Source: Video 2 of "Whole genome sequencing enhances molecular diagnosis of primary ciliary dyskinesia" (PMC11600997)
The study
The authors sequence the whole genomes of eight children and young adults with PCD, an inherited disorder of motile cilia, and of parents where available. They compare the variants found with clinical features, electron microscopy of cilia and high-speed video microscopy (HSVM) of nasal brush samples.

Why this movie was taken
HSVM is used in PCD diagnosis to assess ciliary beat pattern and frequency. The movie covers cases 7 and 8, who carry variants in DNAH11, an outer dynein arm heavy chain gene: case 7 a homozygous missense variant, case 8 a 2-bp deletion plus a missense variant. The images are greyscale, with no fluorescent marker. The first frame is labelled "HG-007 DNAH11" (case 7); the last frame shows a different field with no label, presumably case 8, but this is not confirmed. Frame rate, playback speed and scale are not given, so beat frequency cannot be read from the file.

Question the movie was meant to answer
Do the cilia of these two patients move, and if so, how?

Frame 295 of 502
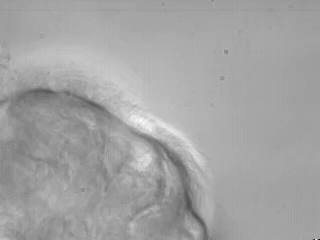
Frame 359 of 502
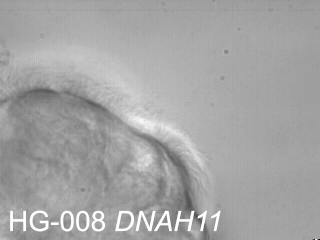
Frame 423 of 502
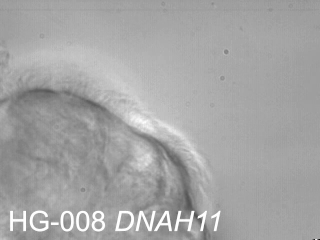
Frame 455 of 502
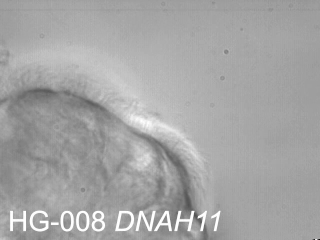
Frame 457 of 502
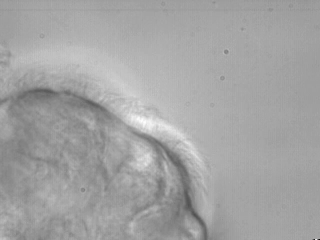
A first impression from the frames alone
A wide, rhythmic beat borders a stretch whose cilia keep one lean and barely swing. Frames: dip shafts go from nearly upright (about 437, 462, 488) to flat (about 451, 477, 501) on a 26-frame rhythm. Shoulder shafts next to them keep a down-shoulder lean, change angle by only about 20 degrees and show no matching rhythm. The apical edge is almost still, so tissue rocking does not explain this. Known: in other DNAH11 patients the beat ranges from nearly static to hyperkinetic (PMC7690114). Inference: cells of one genotype may hold different amounts of working motor. Alternatives are brushing damage, overlapping rows, a stroke along the line of sight, or dip cilia pressing on the shoulder fringe as they fold over it. Confidence is high for the difference and low for its cause.

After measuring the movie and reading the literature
Neighbouring cilia patches sweep by different amounts
In one nasal brush strip from one patient with DNAH11-related ciliary disease, a short patch of cilia sweeps widely on a steady rhythm while the stretch beside it visibly swings much less, but a faint brightness rhythm there means a stroke aimed towards the camera cannot be ruled out.

The deciding test, a top view or through-focus view of the shoulder cilia, cannot be made from this file, and neither can a comparison with healthy strips. The claim kept is therefore narrow: in one strip of one patient (HG-008), one border separates cilia that visibly sweep widely from cilia that visibly sweep little.

In the concave dip, tips travel 11-16 px on a 26-frame rhythm. Strokes of at least 6 px numbered six in the dip and none on the shoulder, lower flank or crest. Shoulder shafts keep their lean, span 18-20 degrees and move about 4-7 px, however slow drift is removed. Visible swing drops within about 10 px. Tissue motion, repeated frames and defocus do not explain this, and in-plane swings of 3-12 px added to the shoulder were recovered.

Several measurements limit the finding. The first reader wrote that the shoulder shows no matching rhythm. Its displacement indeed does not, but its average brightness cycles weakly at 23-30 frames, strongest near 30, and correlates at -0.54 with the dip; open background does not. Tissue shows a fainter version, so scattered light could be the source, but a stroke towards the camera could be too. The rhythm also extends to about s 180. Shoulder intensity variation and base movement match the crest, and the lower flank moves more at its base than the dip does. The shoulder is thus reduced in visible swing, not shown to be nearly immotile; static DNAH5 cilia gave 1.0-3.5 px in case 1 and mostly below 1 px in cases 2 and 4.

The border is present in 1 of 2 DNAH11 recordings. Case 7 shows a gradual taper and a second patch with another period. 

Ordinary local variation between cells is the likeliest reading (inference, about 50%), a turned beat plane the main rival (30%), then brushing or restraint. Unequal motor content is untested.

The source paper says only 'dysmotile'; text, Table 1, both figures and both supplements were examined and none measures motion in the parts returned. Mixed static and hyperfrequent cilia are already described in PCD with normal ultrastructure, DNAH11 siblings vary, and about a fifth of healthy children's edges have dyskinetic areas. What is left as new is a measured border in a single strip, which is of little weight without controls.

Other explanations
1. Different beat plane: shoulder stroke partly along the line of sight on a curved edge, 30%. For: the shoulder brightness rhythm near 26-30 frames, absent from background, is what an out-of-plane stroke could give. Against: shafts stay sharp and lean in plane; the modulation is weak and tissue shows a similar trace, so it may be scattered light from the dip. Undecided.
2. Brushing damage, mucus or mechanical restraint, including dip cilia pressing on the shoulder fringe, 14%. For: constant lean; 26-frame rhythm spreads to s 160-180 and brightness correlates with the dip. Against: no 26-frame displacement beyond s 180. Damage untestable.
3. Cells of one genotype holding different amounts of working motor (the first reader's inference), 4%. Compatible with a missense product; nothing in the movie tests it.
4. Artefact (drift, splice, focus, tracking blind to in-plane swing), 2%. Tested, not supported.

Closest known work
Nearest: PMC4016480 (opened by search terms). PCD with normal ultrastructure; biallelic DNAH11 mutations in 21 patients. Legend to Additional file 3: 'Some cilia are static, others beat with a hyperfrequent pattern'. Same: mixed motility in one sample. Differs: cultured spheroids, genotype of that video not stated in the passage; I could not view it. What remains new is only a measured border along one DNAH11 brush strip.
PMC7690114 (opened): DNAH11 siblings range from nearly static to hyperkinetic; between patients, not within a strip.
PMC7545929 (opened): about 20% of healthy children's edges have dyskinetic areas; no border measured.
PMC3562218 (opened): scores edges by majority, half or minority of cilia beating; no DNAH11 map.
PMC10394421 (opened): maps frequency spread in cultures, top view.
PMC13275048 (opened) and PMC5364668 (opened): terms searched gave nothing on this point.

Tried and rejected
Per-pixel dominant period and raw standard deviation: shoulder intensity variation looked as large as the crest's. Raw-frame orientation: biased by the static halo, repeated mean-subtracted. Half-clip harmonic share: not discriminating (0.65-0.92 everywhere), unused. Detrending as the reason for a small shoulder swing: rejected. My first claim that an out-of-plane 26-frame beat was excluded by pixel intensity: withdrawn after regional brightness showed a 23-30 frame rhythm. 'The rhythm is not transmitted': withdrawn for the same reason. Looping, drift, defocus: rejected.

